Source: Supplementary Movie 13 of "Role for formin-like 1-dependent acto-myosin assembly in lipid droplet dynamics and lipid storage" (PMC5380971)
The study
The authors use live and fixed-cell imaging, protein depletion and in vitro assays in cultured human cells to examine how actin and actin-binding proteins relate to lipid droplets, the organelles that store triacylglycerol.

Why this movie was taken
To follow a formin (FMNL1), actin filaments and lipid droplets together in a living cell. Human U2OS osteosarcoma cells were transfected with GFP-FMNL1 and BFP-LifeAct (labels actin filaments), loaded with 400 µM oleic acid overnight to give many droplets, then moved to growth medium for filming. Droplets are stained with LipidTOX deep red. Four panels show the same field, left to right: BFP-LifeAct, GFP-FMNL1, lipid droplets, and merge (droplets red, FMNL1 green, LifeAct blue). Arrows and arrowheads are the authors' marks for sites and droplets of interest. One image every 2.59 s, 116 frames, printed clock 0 to 297 s. Scale bar 2 µm.

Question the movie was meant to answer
How do neighbouring droplets move relative to one another, and where and when, if at all, do the FMNL1 and actin signals change around them?

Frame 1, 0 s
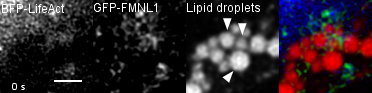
This osteosarcoma cell has stored its overnight load of oleic acid as triacylglycerol in lipid droplets, each an oil core under a single phospholipid layer studded with proteins. The droplets sit packed in a chain-like cluster, from about half a micrometre to nearly 1.5 µm across. The three marked droplets, one large, one medium and one small and dim, lie close together but still read as separate bodies. The dim one may be smaller or partly out of focus. At this resolution, closeness cannot distinguish touching from fusing.

Droplets can grow by synthesising lipid locally, by transfer of lipid between neighbours, or by fusing, and they can be moved or held by the cytoskeleton. Formins such as FMNL1 nucleate and elongate unbranched actin filaments, so local recruitment could build filaments that push droplets together or apart; the movie tests whether it does.

At the start, FMNL1 is patchy: one group of puncta lies around and above the small marked droplet, another beside the large one. LifeAct reports a diffuse, grainy actin meshwork denser on one side of the cluster, with a faint patch beyond the large droplet, but no clear filament or shell around any droplet. Overexpression and noise make weak puncta uncertain.

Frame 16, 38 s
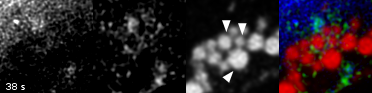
The droplets are already rearranging slightly while the FMNL1 around them keeps changing. The three marked droplets stay separate and in the same order, but the medium and large ones draw roughly 0.1 to 0.15 µm closer. A small unmarked droplet beside the medium one also moves about 0.2 µm nearer the small one. These shifts come before any lasting FMNL1 build-up between the droplets, so loose packing, cytoplasmic flow or other motors can move them. The small droplet's outline wavers from frame to frame, probably because it bobs in and out of focus, so its apparent size says nothing about lipid transfer.

FMNL1 forms short-lived clumps and strands among the droplets. Two sites outlast this turnover: a clump that gathers by about 15 s on the actin-dense side of the medium and small droplets, and the patch beside the large droplet. LifeAct also persists at the large-droplet patch, so FMNL1 and some filamentous actin coexist there, though this alone does not show that FMNL1 built it. Bright LifeAct spots elsewhere mostly come and go within seconds. Neither signal encloses a droplet.

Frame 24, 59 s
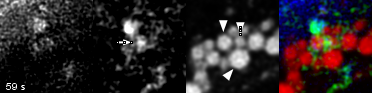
FMNL1 has now concentrated in the gap between the medium and small droplets, the first build-up in this movie that sits at a droplet-droplet interface and outlasts the flicker. A weak spot there at 41 to 46 s becomes a distinct patch by 49 s, brightens by 56 s, and is broader at 59 s. The neighbouring clump on the actin-dense side of the medium droplet intensifies over the same seconds, so FMNL1 is probably being recruited or clustered locally, although focus shifts could contribute.

Actin filaments gather at both places: LifeAct brightens at the clump from about 46 to 49 s, and a fainter, grainy LifeAct haze appears near the gap from about 51 s. This fits FMNL1 assembling filaments there, but the signals rise too closely together, and the haze is too weak, to show which leads. The three marked droplets remain separate at nearly unchanged spacing, so any force from this actin has not yet visibly moved them.

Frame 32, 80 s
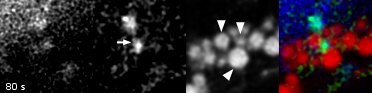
The medium droplet now begins to part from the small one, with FMNL1 in the gap between them. Their centre-to-centre distance holds at about 1.1 µm until 59 s, then grows steadily to about 1.35 µm by 80 s, mostly because the medium droplet moves away. The large droplet keeps its distance from the small one, and its distance from the medium one grows by only about 0.1 µm. FMNL1 reached this gap some 10 s before the movement began, the order expected if it helps open the gap, though the droplets had also shifted earlier without it.

FMNL1 persists there but reorganises instead of steadily building. The patch spreads into a weak, open cluster by 67 s, regathers as an elongated patch at 72 to 77 s, and by 80 s is a compact spot where the medium, small and large droplets come closest. The clump on the actin-dense side breaks into smaller puncta by 75 s, then regains a bright core by 80 s. FMNL1 molecules probably exchange or cluster repeatedly at both sites, and focus may contribute.

LifeAct near the gap stays faint until about 70 s, then rises to a small spot overlapping FMNL1 at 80 s. This fits a few filaments forming at the junction as the gap widens, though the signal is still weak.

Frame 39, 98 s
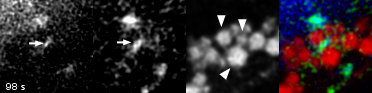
Actin filaments now appear to hold at the junction where FMNL1 has been gathering, while the opening of the gap pauses. LifeAct, only a haze with one weak spot before, forms a small focus there by 85 s. It dims at 88 s but is present again from 90 to 98 s, always overlapping FMNL1, so this is more than random flicker. FMNL1 settled here tens of seconds before this focus, the order expected if the formin nucleates filaments, though the early haze and low signal leave cause unproven.

FMNL1 itself changes from a compact spot to a dimmer, short streak by 98 s, and LifeAct is similarly elongated. Both lie along the cleft between the medium and large droplets, perhaps as a small bundle or meshwork confined there. FMNL1 also strengthens at the patch beyond the large droplet, but LifeAct there stays faint and does not rise with it.

The medium and small droplets stay at about 1.35 µm, and the medium and large at about 1.65 µm. The separation gained earlier is thus kept but not extended, and a small actin focus by itself is not enough to drive further movement at this stage.

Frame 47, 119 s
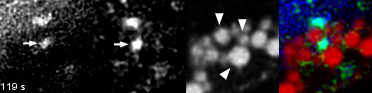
FMNL1 recruitment at the junction enters a stronger, steadier phase, and actin rises with it as the droplets part again. The dim streak is diffuse at 101 s, then FMNL1 brightens by 106 s, condenses by 108 to 111 s and stays compact to 119 s, wedged between the medium, large and small droplets. LifeAct almost fades at 101 s, returns as a haze by 106 s and becomes a broader patch on the FMNL1 by 119 s, nearly double its earlier level. This fits the formin clustering and nucleating a small filament mesh, though the paired rise cannot show which drives which.

Over the same seconds the medium droplet moves from about 1.65 to 1.95 µm from the large one, and from 1.35 to 1.55 µm from the small one, whose own spacing from the large one is unchanged. Throughout, the medium droplet keeps close to 1.0 µm from a small unmarked neighbour, as if pivoting around it. Growing filaments could be wedging the droplets apart, but the coincidence does not exclude passive rearrangement.

FMNL1 beyond the large droplet peaks near 108 s, then becomes weaker and more diffuse. Elsewhere in the cluster FMNL1 outlines a ring, roughly 1 µm across, from 106 to 116 s with no stained droplet inside, perhaps another compartment.

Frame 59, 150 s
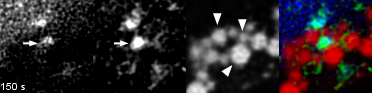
FMNL1 now forms a stable assembly at the junction, and the medium droplet completes its move away. The patch stays bright and compact throughout, tilts and spreads a little, and by 150 s is broader, filling more of the space between the medium, small and large droplets. LifeAct persists on it too, but as a grainy, changing patch, sometimes open-centred, that shifts toward the small droplet by 150 s. FMNL1 is probably held here while a filament mesh turns over around it; filaments kept growing by the formin while others disassemble would look like this, though low LifeAct signal makes the fine pattern unreliable.

The medium droplet moves from about 1.6 to 1.75 µm from the small one by 134 s, and briefly reaches 2.1 µm from the large one before settling near 1.95 µm. Movement then stops although the assembly stays bright, so FMNL1 and actin at the junction do not keep pushing the droplets apart indefinitely. The small unmarked droplet keeps its distance from both the medium and the small one, so the three swing from a tight triangle toward a line, with the unmarked droplet ending nearly between them. Another unmarked neighbour sits slightly nearer the large droplet by 150 s, but weak FMNL1 strands there do not establish a cause.

The droplet-free FMNL1 ring recurs through much of this interval in nearly the same place, which favours a lasting compartment over chance strands.

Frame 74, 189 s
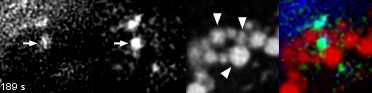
FMNL1 remains anchored at the junction, now for about 80 s without dispersing, and the actin there reaches its strongest level so far. LifeAct on the patch climbs to a peak near 170 s, then eases slightly and is drawn out by 189 s toward the actin-dense side. FMNL1 changes outline but stays bright and compact, slightly smaller by 189 s, so recruitment has probably reached a balance with loss. A small filament mesh is probably being renewed there, rather than built up further.

The clump on the actin-dense side behaves differently. Its FMNL1 stretches into an elongated, two-lobed body from about 163 s, while LifeAct there dims by 176 to 181 s before partly returning. FMNL1 abundance therefore does not by itself set how much filament is present; its activity or filament disassembly may vary, or focus may contribute. A strand briefly approaches the junction at 163 s, but does not establish transfer.

The medium, small and large droplets hold their spacing, at about 1.7 µm from medium to small and 2.0 to 2.1 µm from medium to large. The strongest actin signal thus coincides with no further movement; the mesh may be keeping the droplets apart, or merely occupying a space already opened. FMNL1 beyond the large droplet thins to scattered puncta.

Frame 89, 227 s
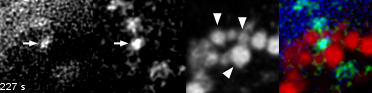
FMNL1 and actin now build up again beyond the large droplet, while the junction assembly holds. The scattered FMNL1 there gathers from about 202 s into an open, ring-like cluster, clearest from 214 to 227 s, and LifeAct forms a grainy patch over it by 202 s. Filaments probably assemble with the formin at this site. No stained droplet fills the ring, so it may surround another compartment or be a loose mesh.

At the junction, FMNL1 stretches at 207 s and then becomes compact again, with LifeAct still on it and more concentrated by 222 to 227 s. The clump on the actin-dense side loses FMNL1 most clearly from about 214 s and breaks into a dimmer cluster, and its LifeAct focus disperses too. The junction is therefore not following a general loss of signal.

The droplets mostly hold their arrangement. The small and large ones stay about 1.24 µm apart, and the medium one stays about 2.0 µm from the large one. The medium one drifts from about 1.7 to 1.8 µm from the small one by 227 s, a slight further parting, not an approach.

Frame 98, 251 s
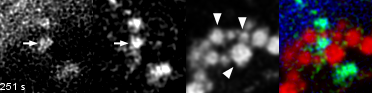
FMNL1 is condensing beyond the large droplet, and actin builds with it. The open cluster loses its ring shape by 233 s and stays a loose mesh to 238 s. A bright focus forms in it by 243 s, then several adjoining foci by 251 s. This rapid reshaping favours a loose FMNL1 assembly over the coat around a compartment I suggested. LifeAct there stays grainy and forms no matching foci, but it roughly doubles over the same seconds, so filaments probably accumulate across the whole site while the formin clusters within it.

The clump on the actin-dense side dwindles to small puncta by 238 s, then regathers by 243 to 251 s, with a LifeAct focus back at 251 s; its loss was reversible.

The junction assembly persists, LifeAct spreading into a broader patch by 251 s. From 248 s FMNL1 also extends a weak tail into the cleft between the large droplet and a small unmarked neighbour, without clear LifeAct. The medium droplet reaches its greatest distance from the small one, about 1.9 µm, and about 2.1 µm from the large one, a further gain of only about 0.1 µm. The small and large droplets keep their spacing, and no droplet fuses.

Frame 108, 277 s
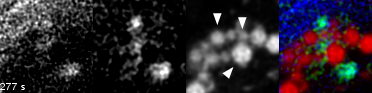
The junction assembly is now coming apart after about 150 s of stable FMNL1. FMNL1 is still compact at 256 s, opens into a crescent by 259 s and a bent streak by 264 s, thins to a branched strand by 269 s, and is only a weak mesh by 277 s. LifeAct there weakens from 256 s, survives as a few spots at 264 s and leaves a diffuse haze, so filaments seem to go slightly before or along with the formin. Filament disassembly may release FMNL1, or FMNL1 may detach or be inactivated so that filaments are no longer replaced.

FMNL1 beyond the large droplet stays bright and becomes more compact, with LifeAct still on it, so bleaching or a general focus loss is unlikely to explain the change.

The medium droplet slips back by only about 0.1 µm toward the small and large ones, close to the measurement noise, and otherwise stays apart. The small and large droplets keep the same spacing as before. The assembly is therefore not needed, on this time scale, to hold most of the opened gap, and its loss produces no visible fusion.

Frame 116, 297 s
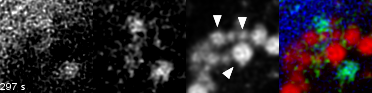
FMNL1 does not rebuild the junction assembly before filming ends. It stays a weak, branching strand between the medium and large droplets, breaking into small puncta that shift from frame to frame, with no compact focus returning by 297 s. LifeAct there remains a haze, with a faint curved patch at the end that is close to noise. Whatever retained FMNL1 here has probably been lost or inactivated, leaving too little formin to sustain a distinct filament mesh.

Beyond the large droplet, FMNL1 and LifeAct persist together. FMNL1 loses its brightest core by 297 s, yet LifeAct there hardly changes, so filaments at that site outlast part of their formin. The clump on the actin-dense side also becomes broader and dimmer in FMNL1, so some late bleaching or focus loss is possible.

The droplets keep the arrangement they reached earlier. The medium one stays about 1.8 µm from the small one and 2.0 µm from the large one, and the small and large ones remain about 1.25 µm apart as separate bodies. The movie therefore shows FMNL1 and actin gathering transiently at a junction from which one droplet parts, but not that this actin moved it.

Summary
These droplets store triacylglycerol, and FMNL1 can nucleate and elongate unbranched actin filaments beside them, which could hold them or push on them. FMNL1 starts patchy around the cluster. It concentrates between the medium and small droplets at 49 to 59 s, then at the three-droplet junction by 80 s. A LifeAct focus on it recurs from about 80 to 85 s. Both strengthen from 106 s. FMNL1 stays compact until 256 s, while LifeAct peaks near 170 s and remains grainy, probably because a small filament mesh is turning over. Both disperse between 256 and 277 s and do not rebuild by 297 s, although the patch beyond the large droplet persists.

The medium droplet parts from the other two, mainly in two steps. Centre to centre, it goes from about 1.1 to 1.35 µm from the small one between 60 and 80 s, and to about 1.75 µm between 103 and 135 s. It then drifts to a maximum near 1.9 µm at about 250 s. From the large one it goes from 1.7 to 1.55 µm in the first 40 s, then mostly between 100 and 135 s to 2.0 to 2.1 µm. Small-to-large spacing stays near 1.2 µm. No fusion is visible: in a companion movie of the same study two droplets become one larger droplet within a single 2 s frame, and no marked droplet here changes size like that.

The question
The movie answers where and when clearly, but the link to movement only partly. FMNL1 enters the gap about 10 s before the first step, and the second step coincides with the strongest rise of FMNL1 and LifeAct at the junction. This fits actin helping droplets dissociate. The gap then stops widening while both signals are still high, and most of it remains after they disperse, so the assembly is at most needed to open it. However, small droplet shifts occurred before FMNL1 arrived, neighbours moved too, and depth is unresolved. One event without perturbation cannot show that FMNL1 or actin supplied the force.

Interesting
First, the junction assembly disperses while FMNL1 and LifeAct persist together beyond the large droplet. Assembly lifetime may be set locally, perhaps by activators or droplet contacts. In mast-cell actin waves, the timing of FMNL1 recruitment depends on its GTPase partner Cdc42, not on actin [PMC11378572], so local Cdc42 is a candidate. I am fairly sure of the difference, not its cause. FRAP at both sites with a Cdc42 activity reporter would test it. Acute formin inhibition with SMIFH2 would be hard to read, because it also inhibits non-muscle myosin 2A [PMC8121067].

Second, FMNL1 and LifeAct are coupled only loosely. They rise together at the junction and beyond the large droplet, but LifeAct in the clump on the actin-dense side dips at 176 to 181 s while FMNL1 stays bright, and beyond the large droplet LifeAct holds at the end as FMNL1 declines. Some clustered formin may be inactive, or filaments may outlive it. My confidence is moderate, given overexpression, saturated FMNL1 cores and the weak LifeAct signal. Endogenously tagged FMNL1 and an actin-assembly-deficient mutant would help.

Third, the medium droplet seems to swing around a small unmarked droplet. From 41 s this neighbour stays close to 1.0 µm from the medium droplet and 0.85 µm from the small one, while the angle between them opens from about 70° to more than 160°. The three end nearly in a line, with the unmarked droplet in between. Separation may therefore be a hinge-like rearrangement of a linked chain, with or without pushing by actin at the junction. My confidence is moderate, because this is one focal plane. Fast three-dimensional tracking of many separations, with and without FMNL1, could distinguish these.

